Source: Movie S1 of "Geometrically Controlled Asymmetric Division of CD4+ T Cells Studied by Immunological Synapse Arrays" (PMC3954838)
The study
The authors print small spots of activating antibodies (anti-CD3 and anti-CD28) on glass, coat the area around them with the adhesion molecule ICAM-1, and seed primary CD4+ T cells from C57BL/6 mice. They vary spot size and spacing and study how the T cells divide.

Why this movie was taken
Most of the study uses fixed cells, so live imaging was added to follow division over time. Cells were cultured on the array for about 32 h, then positions with mitotic cells were chosen and filmed. Grey is DIC (the cells); red is the fluorescence of the printed activation sites, not a signal from the cells. The sites are 10 µm wide; the spacing is not stated for this movie but looks like the 25 µm version. Single panel, one image every 30 s for 1.5 h, clock in hr:min. The white bar at lower right is 10 µm. White and yellow arrows were added by the authors and are not explained; other cells are also in view.

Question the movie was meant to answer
Where are the dividing T cell and its two daughters relative to the activation sites, and how do they behave during and after cytokinesis?

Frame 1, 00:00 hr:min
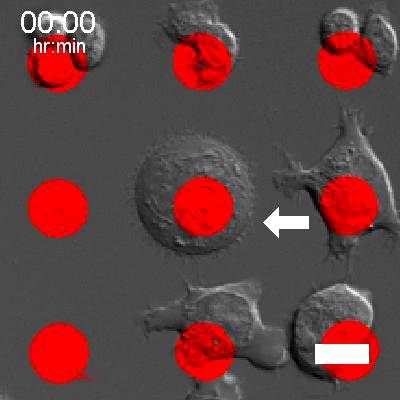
These primary CD4+ T cells sit on an artificial antigen-presenting surface. Anti-CD3 and anti-CD28 on each 10 µm site engage the T cell receptor complex and the costimulatory receptor, while LFA-1 on the T cells can bind the surrounding ICAM-1, letting them adhere and crawl between sites. Known work shows that such stimulation drives a small resting T cell to grow into a blast and begin dividing after roughly a day or more, which fits filming at about 32 h. The movie asks whether a dividing cell stays at its synapse, and whether its daughters share that site, leave it or find another.

The cells are already in different states. The arrowed cell is a large blast, about 21 µm across, with a nearly circular outline fringed by fine projections, and it covers one whole site slightly off-centre. It is probably the mitotic cell, but no furrow is visible and chromosomes cannot be made out, so a broadly spread interphase synapse is also possible. Its neighbour on the next site is angular and extends several protrusions while keeping contact with the antibodies, as an interphase, motile cell would. Much smaller round cells at other sites probably have grown less. Two sites are unoccupied, available to any cell that migrates.

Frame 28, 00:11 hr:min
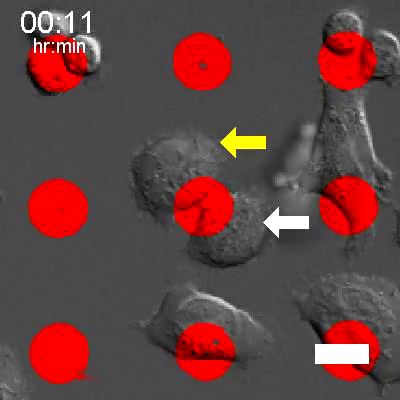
The arrowed T cell has divided directly on its activation site, which settles the earlier doubt: it was mitotic. It was still round at 00:02, had elongated and begun to pinch by 00:04, and was two lobes by 00:06. Spindle elongation and an actomyosin ring are the known drivers of such rapid cleavage, although neither is visible here. The furrow cut across the site, so each daughter inherited contact with part of the same antibody patch.

By 00:11 the daughters have flattened, with rougher, more ragged margins, probably because actin is returning to cortical protrusions and adhesion as they leave mitosis. They remain apposed over the site; a midbody bridge could persist there, so abscission cannot be judged.

Interphase neighbours are more mobile. The site above the pair has been vacated, and the angular cell now stretches from its own site toward the next, suggesting that antibody contact does not fully arrest migration.

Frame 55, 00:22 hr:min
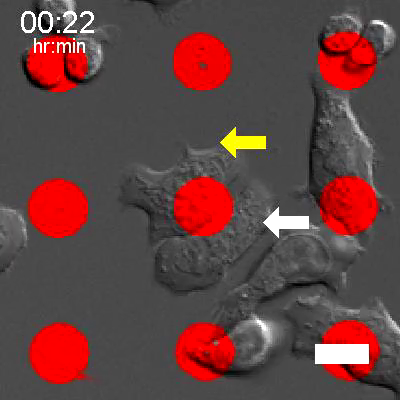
The two daughters re-spread as they return to interphase, and neither has left the site where they were born. Their compact lobes thinned and widened until, by about 00:19, both extended well beyond the antibody patch. By 00:22 the yellow-arrow daughter has pushed out separate protrusions with concave edges between them, while the white-arrow daughter curves around the other flank and extends a broad lobe toward the lower blast. Rebuilt integrin adhesion to ICAM-1 and Arp2/3-driven actin probably power this, while T cell receptor contact may help hold both cells. A notch marks their border at the patch rim beside that lobe, but the line cannot be followed across the antibodies, so how they share the site is uncertain.

The blast on the site below shows how quickly the hold on antibody can loosen. It shifted sideways, rounded up around 00:17, then crawled off by 00:21 with a broad nucleus-bearing front and narrow granular rear, resembling amoeboid migration with a uropod. Retraction fibres still stretch from that rear to the patch, and by 00:22 its frayed end touches the rim again, so contact may never have been lost. Another cell, arriving from the opposite side, slid over the site within about a minute.

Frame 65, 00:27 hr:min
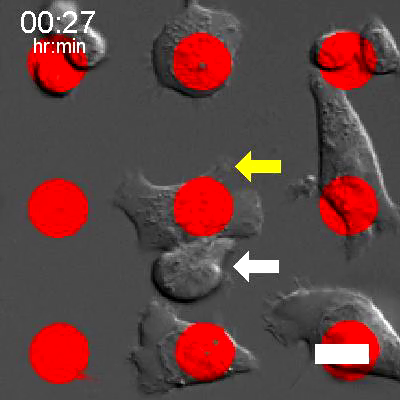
The daughters are now separating: one is moving off the shared antibody site while its sister stays. The white-arrow daughter narrowed into a diagonal strip by 00:25–00:26, then pulled its body toward the lobe at its free end, and by 00:27 it is a compact, thicker cell beside the site. Actomyosin contraction and release of its adhesions probably drove this, although it still touches its sister and a small overlap with the antibodies or a residual bridge cannot be excluded. The yellow-arrow daughter withdrew its upper protrusion but keeps the site. The flat lobe on the site's far side is probably hers, spreading into space her sister vacated.

Neighbours also settle on sites. A crawling blast reached the empty upper site around 00:25, first extended past it, then spread over it by 00:27, consistent with a receptor-triggered stop. The lower blast, whose frayed rear had stayed at the rim of its site, pulls its body back along that line and spreads over the antibodies by 00:24, while the visitor moves on to the next site's cell. The attached rear probably guided this return.

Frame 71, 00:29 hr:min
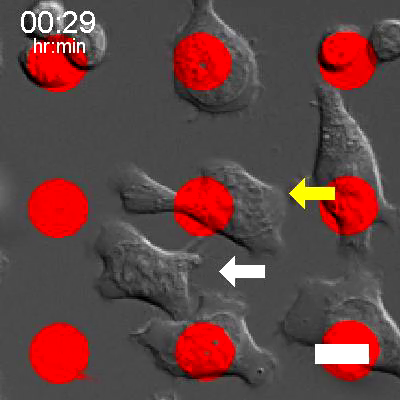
The two daughters now polarise and crawl in opposite directions, and as they part a thin strand comes into view between them. It runs from the pointed rear of the white-arrow daughter to the near edge of her sister. It could be the intercellular bridge, with abscission still pending about 25 min after furrowing, or a retraction fibre or membrane tether; without a midbody or tubulin marker these cannot be told apart.

The white-arrow daughter flattened from her compact form around 00:28 and advanced a broad front over the ICAM-1, away from the site. Her sister's granular cell body moved across the antibodies to the opposite side, leaving a narrowing tail that still crosses the site. That continuity supports assigning her both lobes, and shows that she keeps contact without being fixed in place. Forward actin protrusion with rear contraction probably drives both cells.

The blast on the upper site slid sideways until one margin aligned with the patch edge, as if receptor engagement anchors it there.

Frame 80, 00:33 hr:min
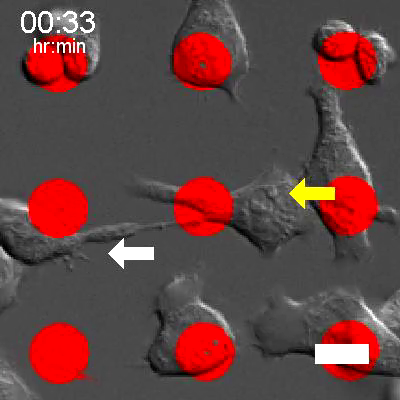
The white-arrow daughter is migrating away while the link to her sister holds and lengthens. She crawls about 20 µm in four minutes, and her rear is drawn into a tapering tail and a thin, slightly beaded strand that still reaches the birth site and her sister's margin. A second, finer thread from her rear briefly spanned to the lower neighbour she had touched, but was gone by about 00:32. Ordinary adhesion tethers evidently form here too, so the sister link's longer survival favours an uncut bridge without proving it.

Her path skirts the rim of an empty site without spreading over it, so proximity alone does not stop her; whether her edge engages the antibodies is unclear. The yellow-arrow daughter keeps only a narrow tail across her site, while her body contacts the next cell, probably pulled forward by actin protrusion against that anchor.

The lower blast swung sideways and returned without losing its site, as before, and a second small cell moved onto the upper corner site.

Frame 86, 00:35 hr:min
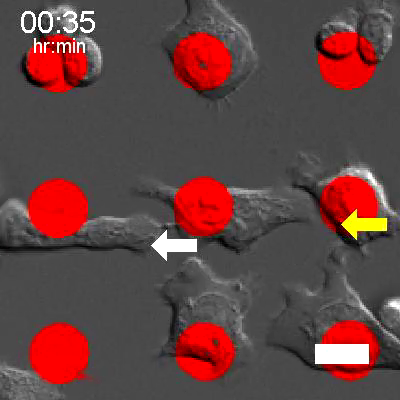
Both daughters stop pulling apart and shift mass back toward their birth site, so their opposite polarity was not fixed. The white-arrow daughter's drawn-out tail fills, from about 00:34, into a broad, granular lobe that nears the site, leaving only a short thread to her sister. Actomyosin contraction probably drives cytoplasm rearward; tension in the link might contribute, but her front lies out of view, so full reversal is unproven. The thread survives this shortening, and abscission remains unresolved.

The yellow-arrow daughter draws her cell body back and widens over the antibodies, showing that the remaining tail could serve as an anchor for re-engagement. The neighbour she had reached abruptly withdrew its long extension around 00:34 and compacted on its own site, probably by detachment and contraction, perhaps helped by their contact.

The upper blast extended and retracted a lobe without leaving. The lower blast spread lamellae over ICAM-1, its nucleus now mostly off-site while its rear margin crosses the antibodies: T cell receptor contact allows considerable exploration.

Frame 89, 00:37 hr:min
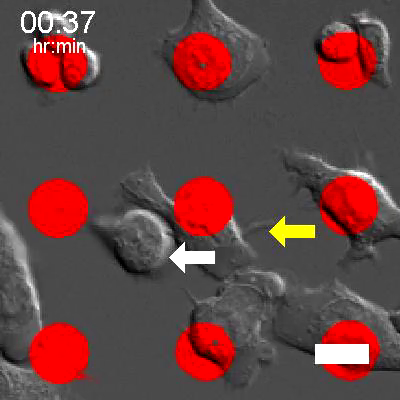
The white-arrow daughter completes the reversal that was still uncertain: she withdraws her far end and gathers into a compact, nearly round cell beside her sister. Her long strip first swelled on the sister side, then its outer end pulled in within about 30 s, leaving a short point toward the empty site she had skirted. So fast a collapse suggests de-adhesion and actomyosin contraction rather than new protrusion. A fine link was still visible at about 00:36; with the cells now apposed it cannot be followed, so abscission stays unresolved.

The yellow-arrow daughter also repolarises. Her broad extension toward the neighbouring site shrank to a thin retraction process, while she pushed a flat lamella toward the lower blast and widened her opposite lobe, still spanning the birth site. After the lamella reached it, the blast's facing edge thickened into a ruffle, perhaps a contact response, though it was already shifting sideways with only part of its body on antibody.

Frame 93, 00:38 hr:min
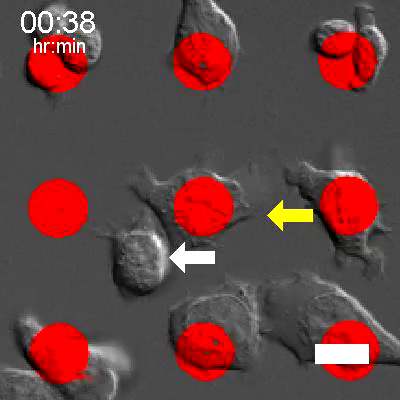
The yellow-arrow daughter re-centres on her birth site, turning the brief polarised search back into a radial spread. Over about 1.5 minutes she withdraws the lamella that had touched the lower blast, then extends lobes and a thin sheet around much of the antibody patch. Receptor engagement there probably favours local actin assembly, although a spontaneous change of polarity would look similar.

The white-arrow daughter stays compact and shifts a few micrometres farther from the site, while her point toward the empty site thins to fine retraction fibres. A flat margin still lies against her sister, so any bridge remains hidden.

The lower blast drops its ruffle and brings its nucleus-bearing body back over its antibodies within a minute, another excursion ending in return. In contrast, the upper blast retracts its broad lamella, leaving one margin across its site. A cell, probably the one from the left edge, suddenly covers the vacant lower corner site, its blurred lobes apparently raised off the glass; whether it stops there is not yet known.

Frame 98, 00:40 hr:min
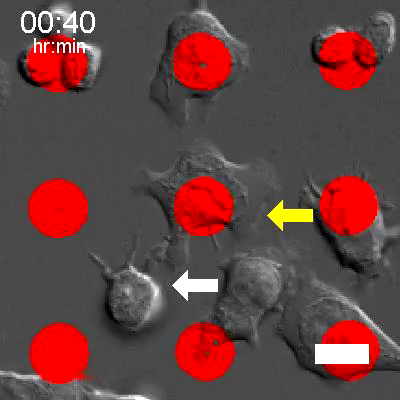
The white-arrow daughter now breaks broad contact with her sister and retreats as a compact, rounded cell, shifting about 6 µm from 00:38 to 00:40, and their separation brings the fine link back into view. A ragged, beaded strand runs from the sister's process across most of the gap to the white-arrow daughter's near side, with a small distinct granule where it joins the process. A granule also sat on the strand around 00:30–00:34. A midbody on an uncut intercellular bridge would look like this, although a varicosity on a membrane tether could too, and the last micrometre or so beside the rounded cell is hard to follow. Two stiffer processes trail toward the empty site and the birth site, probably retraction fibres left where adhesions release slowly.

The yellow-arrow daughter keeps the birth site and widens her thin sheets around it, extending the radial spreading.

Antibody overlap goes with different behaviour in other cells. The upper blast, previously with one margin on its site, flows back over it and beyond. The lower blast spreads sideways, then contracts diagonally, nucleus-bearing lobe leading, until only its rear edge touches antibody. The lower corner visitor has gone within about two minutes, so landing on a site did not arrest it.

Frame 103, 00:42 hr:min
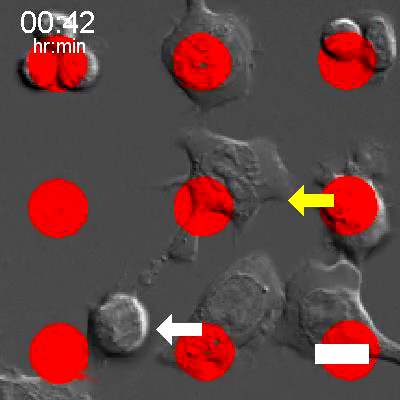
The daughters move apart again while the link between them stretches and holds. The white-arrow daughter stays rounded and shifts another 6 µm or so, losing both stiff trailing processes by about 00:42, probably because their last adhesions released. She now lies beside the empty lower corner site without spreading on it. Her sister's process draws out between them into a thin, beaded strand that runs almost to her, and the small granule stays where the strand meets the process. That the link outlasts the retraction fibres favours an uncut bridge, but a membrane tether remains possible without a midbody marker.

The yellow-arrow daughter ends her radial spread. She advances a broad lamella away from her sister and vacates one side of the birth site, leaving a concave rear edge across the antibodies, as expected if actin protrusion leads and contraction follows.

The lower blast stretches until its lamella meets hers, then retracts within a minute and widens beside and partly over its own site; the antibody contact it kept may have served as an anchor, though only its position is seen. The upper blast withdraws its long lobe and rounds up around its site.

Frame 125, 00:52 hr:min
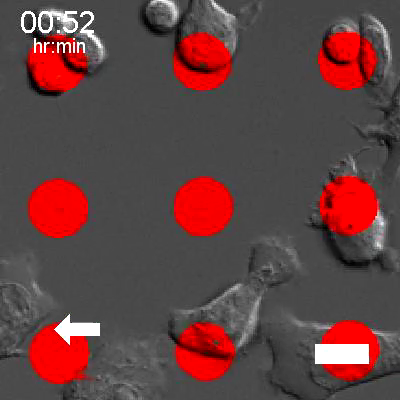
The link between the daughters breaks, and both abandon their birth site. At about 00:44 a taut, beaded strand still joined the white-arrow daughter's pointed rear to her sister's process. By 00:45 it had parted beside the small granule: the granule stays on the sister's process, while the freed strand lifts off the glass and recoils toward the white-arrow daughter, shortening to a round bead by 00:46 that disappears beside her about a minute later. The recoil shows it was under tension. A cut on one side of a midbody, leaving the remnant with one daughter, is a known form of abscission (PMC6174351) and would fit a break about 40 min after furrowing, but rupture of a membrane tether would look similar.

The yellow-arrow daughter then retracted her tail across the antibodies, leaving the birth site empty by about 00:47, and migrated past the next, occupied site, trailing a ragged uropod-like rear and nearly leaving view by 00:52. Her sister, following the authors' arrow through a stretch at the frame edge, rounded the empty corner site, her edge crossing part of it around 00:49–00:51, without settling. Antibody contact therefore did not prevent departure; whether it delayed it is not tested here.

The upper and lower blasts extend and retract repeatedly yet keep their sites, so retention varies between cells.

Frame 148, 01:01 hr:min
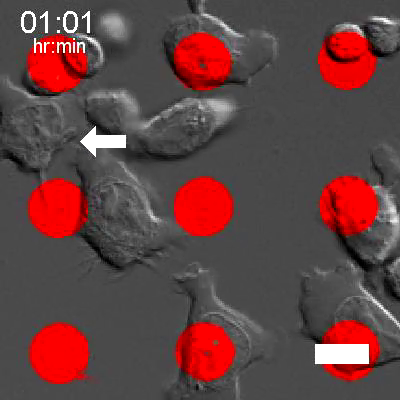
The white-arrow daughter now migrates from site to site instead of forming a new stable synapse. She crawls about 30 µm in nine minutes, spreads beside the next empty site around 00:57–00:58, overlaps part of it by 00:59, then moves on toward the occupied upper corner site, leaving only a thin tail at the rim she crossed. Weak or brief receptor engagement, or reduced stop signalling after prior stimulation, could explain this; neither is measured here. Integrin grip on ICAM-1 probably supports the crawling.

A large blast entering from below follows a similar route between sites. Its broad, thin front leads while retraction fibres trail behind, and it reaches the rim of the site she has just left. Another elongated cell enters from the side where her sister departed; it could be the sister, but nothing confirms that.

The birth site stays without a settled cell, as small round cells only pass by. The lower blast stretches far off its antibodies and recoils within two minutes, and the upper blast spreads widely before repolarising, so both keep their sites.

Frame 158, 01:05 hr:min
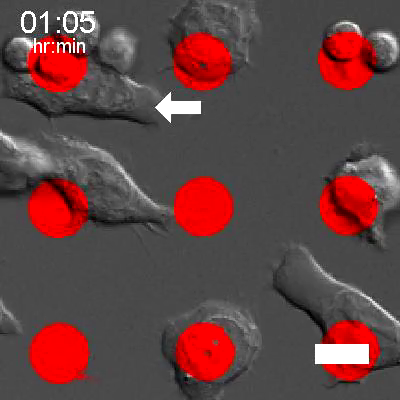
The white-arrow daughter repolarises beside the upper corner site. By 01:02 a thin lobe emerges on the flank facing the upper blast, and about a minute later her thin tail releases from the rim of the site she had crossed. The lobe becomes a broad front that by 01:05 reaches about 13 µm beyond her former margin, stretching her along the lower edge of the corner site. She probably overlaps its antibodies, but the small round cells there obscure this. New actin protrusion backed by integrin grip on ICAM-1 probably drives the turn, so she is still exploring rather than re-centring on antibody.

The elongated cell that may be her sister squeezes between her and the large blast, apparently reaching the far side within about four minutes; neither encounter arrests it. The large blast then draws its front over the next site's edge, its tapered rear reaching the empty birth site's rim.

The upper blast pushes a lobe to her front at 01:04 and withdraws it by 01:05, while the lower blast contracts, then spreads radially around its site. Both again return to antibody.

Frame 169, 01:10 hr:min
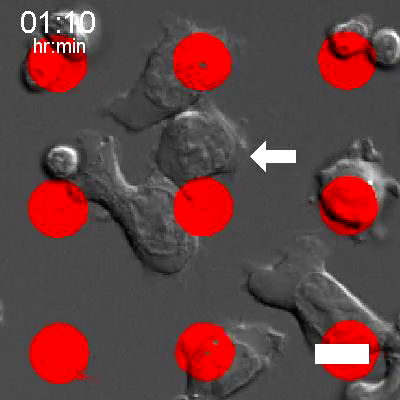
The white-arrow daughter crawls back to the antibody site where she was born, so leaving it did not commit her to moving elsewhere. The front she turned out at 01:02–01:05 keeps leading: by 01:07 her rear has pulled clear of the upper corner site and she slides diagonally inward, about 24 µm in all. By about 01:08 she slows and shortens into a compact body with a thin side veil, and by 01:10 her margin just meets the birth site's rim. Receptor engagement there could slow her, but the overlap is slight, and crowding by the upper blast and the large blast, which now flank her, is equally plausible.

The large blast reverses: the tapered end I called its rear becomes the new front by 01:06–01:07. By 01:10 its nucleus-bearing body lies against the birth site, overlapping its edge, with a drawn-out tail behind, probably after actin protrusion and contraction exchanged poles.

The upper blast swings a lobe from one side of its site to the other within about two minutes, keeping one margin on antibody. The lower blast ends its radial spread and shifts sideways, also still touching antibody.

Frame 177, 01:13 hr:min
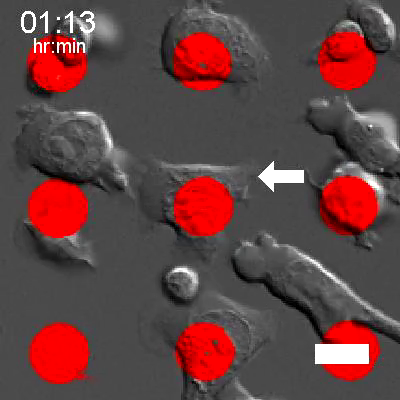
The white-arrow daughter re-forms overlap with the antibodies on her birth site, now alone, almost 70 min after the furrow. Her margin sweeps across the upper half of the site by 01:11 and past its far rim by about 01:12. By 01:13 she has flattened into a sheet roughly 20 µm wide, with a concave edge on the side she came from. Receptor-triggered actin spreading would explain this, but both flanking blasts withdraw as she spreads, so the freed space could also have allowed it; the movie cannot separate the two. Whether she stays is not yet known.

The large blast, touching the same site, responds differently: its former tail broadens into a front, its nucleus-bearing body leaves within about a minute, and only retraction fibres trail toward her.

The upper and lower blasts re-spread over their own sites. An elongated cell from the lower corner extends two competing lobes, withdraws the one facing the neighbouring occupied site, and edges toward the birth site with rounded, perhaps bleb-like projections.

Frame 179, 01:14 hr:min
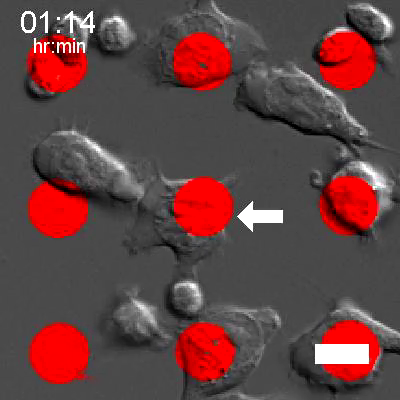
The white-arrow daughter keeps hold of her birth site but redistributes around it, so her renewed contact with antibody is dynamic. Her trailing corners thin to retraction fibres, while her granular body shifts across the patch and she pushes a ragged lobe toward the large blast and a narrow process toward the small round cell below. Actin protrusion on ICAM-1 with receptor contact as an anchor would explain this, though a slow crawl off the site would start similarly.

The large blast draws in its former broad front, leaving fine retraction fibres there, and its opposite end swells toward her: its departure has stalled or is reversing.

The elongated corner cell loses its bleb-like front, thins to a ragged tip, then recoils within about 30 s and spreads around the lower corner site, probably by contraction toward a remaining antibody-side anchor.

Others do not stop: a uropod-bearing cell advances about 13 µm past the upper corner site to the upper blast, and a small cell leaves the vacant neighbouring site.

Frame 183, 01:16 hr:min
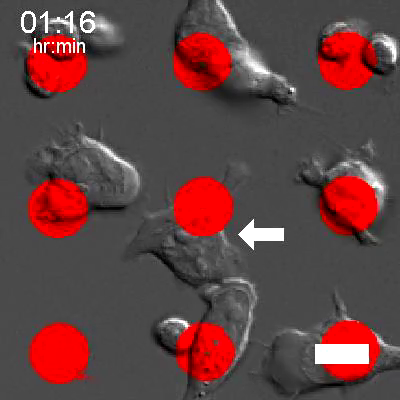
The white-arrow daughter stays tethered to her birth site while most of her body slides off it. Her granular, probably nucleus-bearing body shifts about 6 µm toward the lower blast, her front corner on the large blast's side persists, and a thin fan-shaped lamella widens from the site's opposite rim. If that fan is hers, as seems likely, she still spans the antibodies as a thin sheet, with actin pushing at both ends and no single pole winning yet.

The lower blast contracts into a narrower body, then within about a minute extends a lobe that meets her edge, still covering antibody.

The large blast breaks contact with her: the end I read as swelling toward her only rounds up, while its opposite end spreads over the neighbouring site's antibodies, consistent with receptor-triggered spreading.

The uropod-bearing cell reaches the upper blast's site as that blast withdraws its broad lobe. Their border is now hard to trace, so who holds the site is uncertain.

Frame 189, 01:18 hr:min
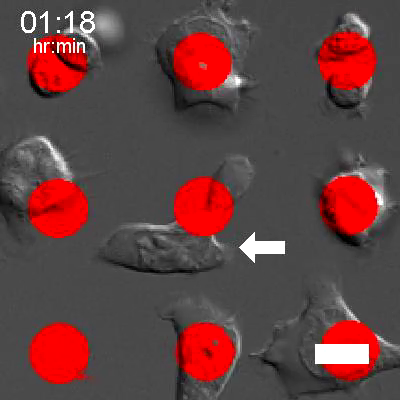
The white-arrow daughter is turning into a migrating shape aimed away from her birth site, yet she probably still keeps a hold on it. She withdraws the corner that faced the lower blast and elongates into a smooth-edged, granular body, her front advancing about 5 µm toward the large blast's side, while her concave flank still meets the patch rim. The fan on the opposite rim nearly vanished around 01:17, when hardly any cell edge showed on the antibodies, then returned as a rounded lobe with no visible nucleus and an edge running to about the middle of the patch. Two competing actin fronts of one cell, joined by a thin sheet over the antibodies, would explain it, though a separate thin cell is possible.

The upper blast appears to keep its site while the uropod-bearing cell climbs over it. The visitor's body rises out of focus above the patch from about 01:16, its bright granular tail shortening at the rim, while beneath it an in-focus cell draws in from a tall column, spreads around the antibodies and shows a nucleus by 01:18. An exchange of occupants cannot be excluded.

The large blast instead slides about 12 µm across its site, trailing retraction fibres, so its spreading there was not arrest. The lower blast pulls back from the daughter and re-covers its antibodies.

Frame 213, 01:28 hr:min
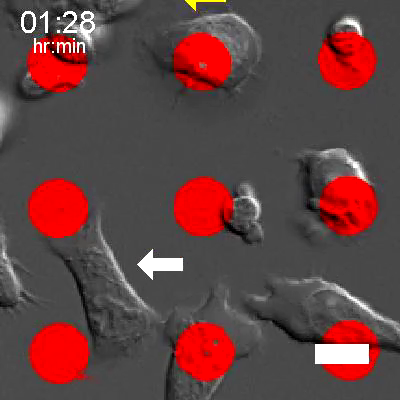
The white-arrow daughter leaves her birth site again, so her return was a stay of about ten minutes, not a lasting synapse. Around 01:20 her body stretches to touch the lower blast while the fan across the antibodies turns ragged; it is gone by 01:22 as she slides off, which supports my assigning it to her. A thin tether to the blast and fine processes toward the birth site mark late-releasing adhesions. She then turns and elongates to nearly 30 µm, reaching the rim of the site the large blast vacates, without clearly spreading over it. LFA-1 grip on ICAM-1 and opposed actin fronts probably drive this exploration.

The authors' arrow now marks her sister at the upper edge, weakening my guess that the elongated cell was her. The daughters thus end far apart, neither on the birth site.

That site instead gains a small cell, which crawled about 29 µm from the upper corner and overlaps its edge. The lower blast repeatedly extends but stays.

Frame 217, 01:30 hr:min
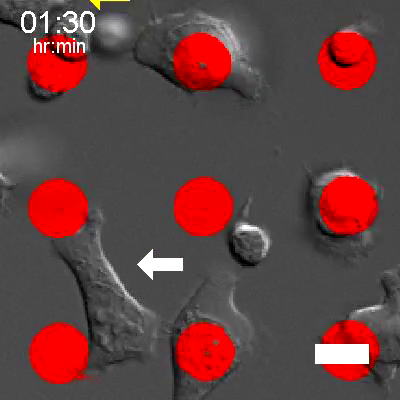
The movie ends with both daughters off the antibodies on which they divided and no cell holding their birth site. The white-arrow daughter pauses in her stretched shape, one end at the rim of the site she reached earlier, while her other end squares off and pushes toward the empty site beyond. Fine strands to the lower blast persist. Competing actin fronts and slow adhesion release probably hold her between sites. The authors' arrow for her sister shifts along the upper edge, but she cannot be identified securely.

The small cell at the birth site also leaves: it slides off, points a thin process at the lower corner cell's front, then rounds up within about 30 s, trailing a tail. That front recoils about 10 µm in the same interval, perhaps through contraction triggered by contact, although it was already withdrawing.

The upper cell reverses its lobe, the lower blast extends, and the neighbour beside the birth site rounds over its patch; all still overlap antibody. Dividing on antibody thus fixed neither daughter there, while some neighbours stayed; with no antibody-free sites for comparison, the movie cannot show how far contact biases position.

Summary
Printed anti-CD3/anti-CD28 sites act as artificial antigen-presenting contacts. T cells can engage them through the T cell receptor complex and CD28, and probably crawl between them using LFA-1 on ICAM-1. At 00:00 a large, round blast covered one site. It elongated and pinched by 00:04 and was two lobes by 00:06, with the furrow across the antibodies. Both daughters flattened and spread over the shared site until about 00:22. From 00:27 the white-arrow daughter moved off, while her sister kept a tail or body on it. They moved apart and together repeatedly, joined by a thin strand that broke and recoiled at 00:44–00:45. The sister's tail left the site by about 00:47. The white-arrow daughter wandered, returned at 01:10, spread over her birth site by 01:13 and left again by about 01:22. Neighbours also explored, some returning repeatedly to their antibodies. Receptor engagement may work as a reversible anchor competing with actin-driven migration; signalling was not measured.

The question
The movie answers partly. It is clear for division: the mother sat on one site (00:00), cleaved there (00:04–00:06), and both daughters first shared it (00:11–00:22). Afterwards neither stayed permanently. At 00:33 the white-arrow daughter skirts an empty site while her sister's tail crosses the birth site; at 00:42 the sister still overlaps it and the white-arrow daughter is off antibody. By about 00:47 both have left. The white-arrow daughter is back at 01:13, but is between sites at 01:30, when the birth site is empty. Her sister's path after 00:52 rests on the authors' arrow. This is not the only outcome: in the study's two companion movies one daughter keeps returning to the division site while the other leaves, or each daughter ends on its own site. How common each is, when abscission occurs and what the receptors signal remain unanswered here.

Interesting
1. The daughters' strand lengthened, shortened, carried a small granule and broke beside it about 40 min after furrowing; the granule stayed with one daughter while the rest recoiled. Similar threads join the daughters in both companion movies, parting roughly 30 and 60 min after furrowing. An intercellular bridge cut on one side of its midbody would fit, and I am fairly confident of a tense link but only moderately that it was a bridge. In HeLa cells pulling on the bridge delays abscission (PMC9730121), so crawling could hinder the cut as well as cause it. Tubulin, midbody and ESCRT-III markers, with migration blocked, would test this.

2. The white-arrow daughter skirted empty sites, yet spread over her birth site for about ten minutes. Recent stimulation may weaken stop signals, or residues there may attract her; chance or space freed by neighbours is equally plausible. Confidence in preference is low. Tracking many daughters with calcium reporters, against randomised paths and sites lacking anti-CD3, would test it.

3. The lower blast repeatedly stretched away and recoiled while only a margin touched antibody. A small synapse may anchor exploration. The behaviour is clear; the mechanism is a guess. TIRF imaging of receptors, LFA-1 and actin, with anti-CD3 density varied and myosin inhibited, would test it.

